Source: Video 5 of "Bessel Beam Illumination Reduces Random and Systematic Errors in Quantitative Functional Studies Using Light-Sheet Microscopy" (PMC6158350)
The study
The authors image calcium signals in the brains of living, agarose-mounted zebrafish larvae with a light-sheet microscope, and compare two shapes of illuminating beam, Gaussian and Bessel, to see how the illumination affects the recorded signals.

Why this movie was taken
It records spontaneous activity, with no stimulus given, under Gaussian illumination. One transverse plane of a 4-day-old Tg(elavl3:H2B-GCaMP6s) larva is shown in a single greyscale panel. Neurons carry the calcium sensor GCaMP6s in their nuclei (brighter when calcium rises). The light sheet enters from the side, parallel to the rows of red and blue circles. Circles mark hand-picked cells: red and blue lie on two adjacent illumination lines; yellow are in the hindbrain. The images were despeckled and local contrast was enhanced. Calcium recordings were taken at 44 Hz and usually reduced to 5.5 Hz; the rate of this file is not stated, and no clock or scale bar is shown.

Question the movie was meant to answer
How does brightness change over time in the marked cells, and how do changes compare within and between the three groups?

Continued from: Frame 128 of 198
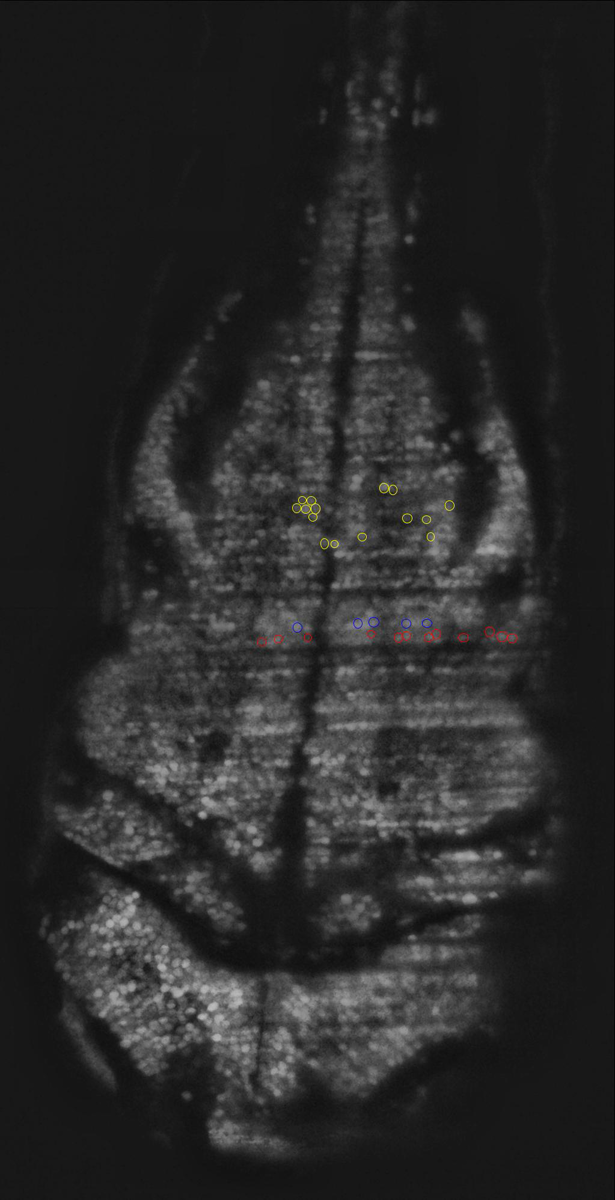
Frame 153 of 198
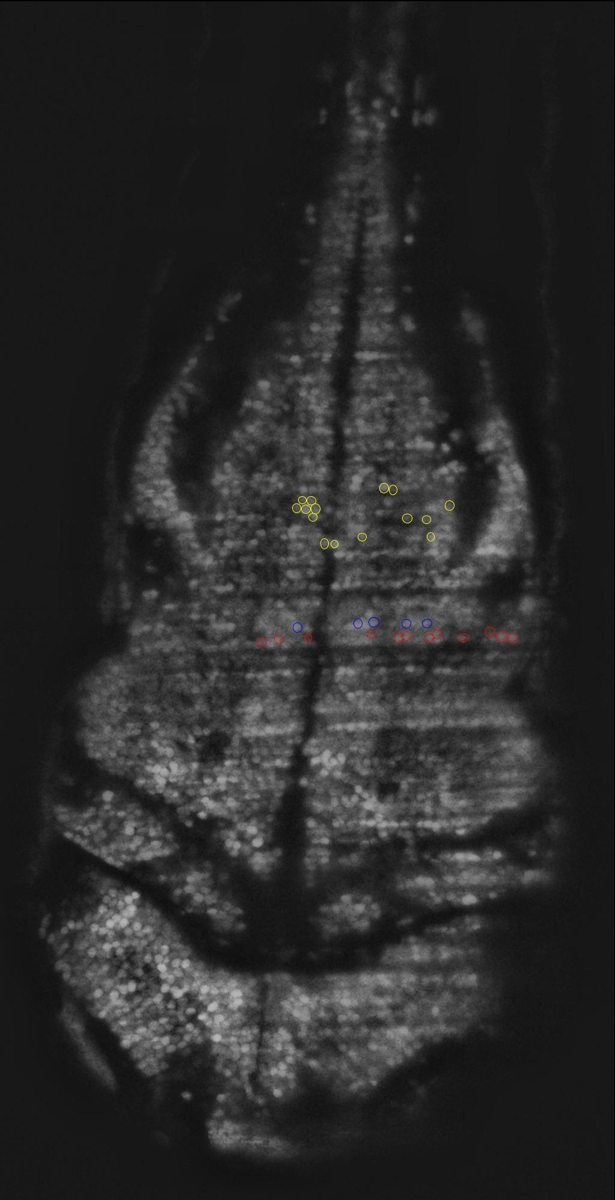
The spinal cord and medial hindbrain keep producing brief, shared bursts. A small pulse occurs at about frame 138 and a larger one builds just before frame 153, when the same neurons beside the midline, on both sides, brighten together with the cord. Most of the plane, including the frontal midbrain arc, does not take part. A repeated pulse in the same selected cells is the signature of an ensemble, and the pulses are much smaller than the first burst, so each probably reflects less firing.

The marked yellow neurons split along these lines. The central pair, the most rostral cell of the dense cluster and the outer cell nearest the midline follow the pulses, whereas the rest of the cluster and the cells beside the lateral group hold nearly steady. Position alone therefore does not decide which neurons take part.

The bright bodies behind the cleft in front of the cerebellar region have almost returned to their starting level, ending their long episode. At the inner border of the lateral hindbrain strip, a few spots flash again, mainly with their shared light line. Red and blue cells continue to flicker in opposite directions with no clear slow rise of their own.

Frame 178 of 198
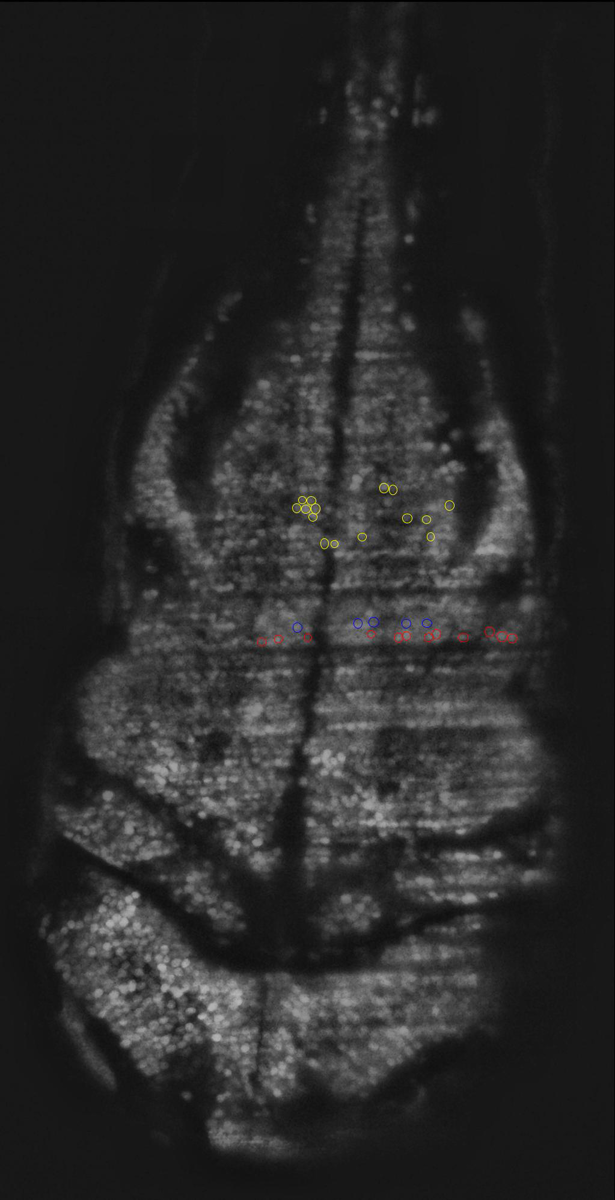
The burst seen at frame 153 fades, and the same network fires again near frame 175. Neurons beside the midline on both sides of the hindbrain and in the cord fall back over about ten frames, stay low, then brighten together once more, and are only partly relaxed at the end. About twenty frames separate the two bursts, so the resting state is one of intermittent activity. Larvae do produce spontaneous swims without cues (PMC4841782), which makes a swim-related rhythm plausible, but this plane alone cannot show whether the circuit also moved the tail.

The marked central pair, the most rostral cell of the dense yellow cluster and the outer cell nearest the midline take part again. Other cells of the cluster and the outer pair nearest the spinal cord show little or no pulse.

The dark strip just rostral to the red cells changes across unrelated tissue on both sides of the midline, while red and blue cells trade brightness from frame to frame. Neurons are unlikely to switch in opposite directions along such narrow lines, so shifting light explains this better. At the inner border of the lateral strip, the spots flash mainly with their own light line, without a sustained rise.

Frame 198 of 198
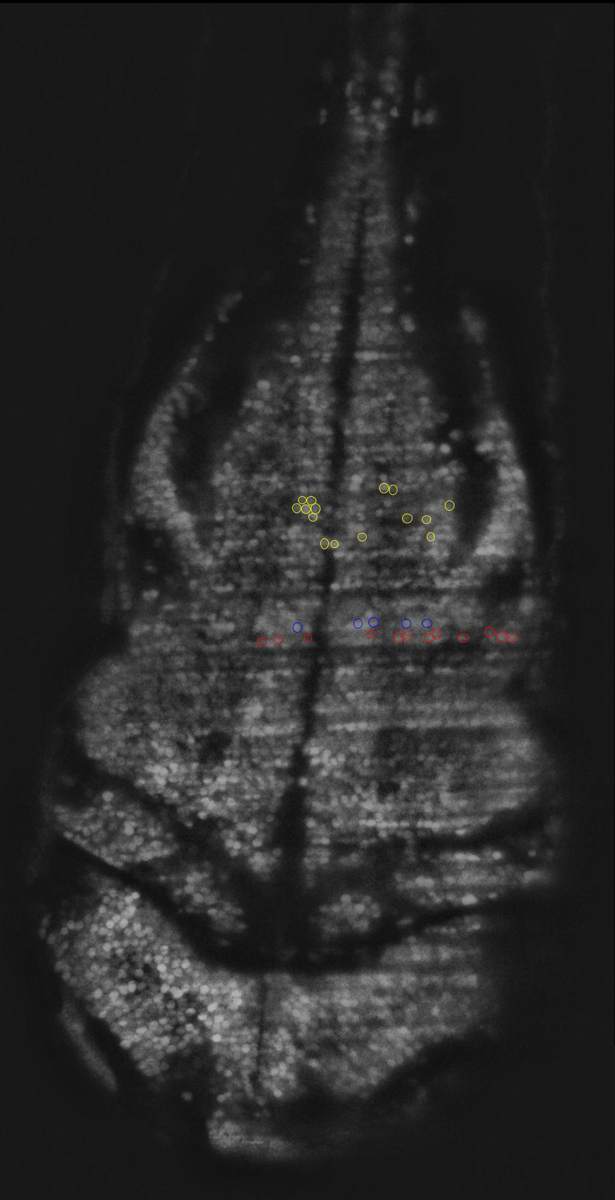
The recording ends during another shared burst. From about frame 190, neurons beside the midline on both sides of the hindbrain and in the spinal cord brighten together and peak near frame 196, and most are still bright in the last frame. The central yellow pair, the most rostral cell of the dense cluster and the outer cell nearest the midline take part again. The outer cell just caudal to the lateral group drifts up more slowly, so it may be following a different source.

At the inner border of the lateral hindbrain strip, the spots flash within a few frames, largely together with their light line, which points to illumination rather than to separate firing. The red and blue lines still trade brightness, also across unmarked tissue on both sides of the midline.

Over the whole movie, a large burst in cord and hindbrain came first, a few neurons held activity longer, and a medial hindbrain and cord network then pulsed again and again. Several yellow neurons belonged to that network. Most red and blue cells followed their light lines, but a few showed a slow rise of their own.

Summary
Neurons firing at rest admit calcium, and nuclear GCaMP6s reports sustained firing as slow brightening and decay. In this larva, a large burst began at about frame 7 in the spinal cord and the medial hindbrain on both sides. The cord peaked near frame 17, hindbrain neurons mostly between 16 and 36, and front hindbrain neurons beside the midline near 28; most had lost half their rise by frames 38 to 50. The probable midbrain arc at the front stayed flat. A few neurons kept their own time: one blue cell was high from about frame 48 to 95, a lateral hindbrain spot from about 60 to 110, and a pair of bright bodies in front of the cerebellar region from about 45 to 125. From about frame 87, the medial hindbrain and cord fired again in brief shared pulses, peaking near frames 87, 100, 112, 129, 138, 153, 175 and 196. Flickering light bands were superimposed. No clock is shown; if the file runs at 5.5 Hz, the pulses are about 2 to 4 seconds apart.

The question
Red cells mostly flickered together, blue cells flickered together by a similar amount, and the two groups moved in opposite directions (fast correlation about −0.8 between group averages), across the midline too. This fits a beam shifting between adjacent lines, not firing. Slow single-cell rises sat on top: one red cell (peak near frame 28), one blue cell near frame 23 and another near 60. Yellow cells shared little fast flicker and did not act as one group. Several outer and central cells joined the early burst; the central pair, the most rostral cell of the dense cluster and one outer cell followed the late pulses; the rest of the cluster stayed nearly flat. Local contrast enhancement means these sizes are only relative.

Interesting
First, the same medial hindbrain and cord neurons that joined the early burst mostly pulse again later. In other larvae, rhythmic synchronous spinal activity is linked to fictive swimming (PMC3620503), so these may be swim attempts. The tissue shifts very little in the plane, but movement in depth was not measured. Confidence is high that the pulses are shared, low to moderate for swimming. Tail tracking or motor nerve recording would test it.

Second, the early burst starts within the first frames. It could be spontaneous or a response to the light sheet switching on, if recording began then. Confidence is high for the timing, low for the cause. Longer recordings after light adaptation, in several larvae, would test this.

Third, some neurons stay bright long after the burst: one outer yellow cell until about frame 75, the late blue cell, and the pair in front of the cerebellar region. They may keep firing, as known persistent-activity neurons do, or clear nuclear calcium slowly. Confidence is high for the difference, low for the mechanism. Electrophysiology or a faster cytosolic sensor could distinguish these.

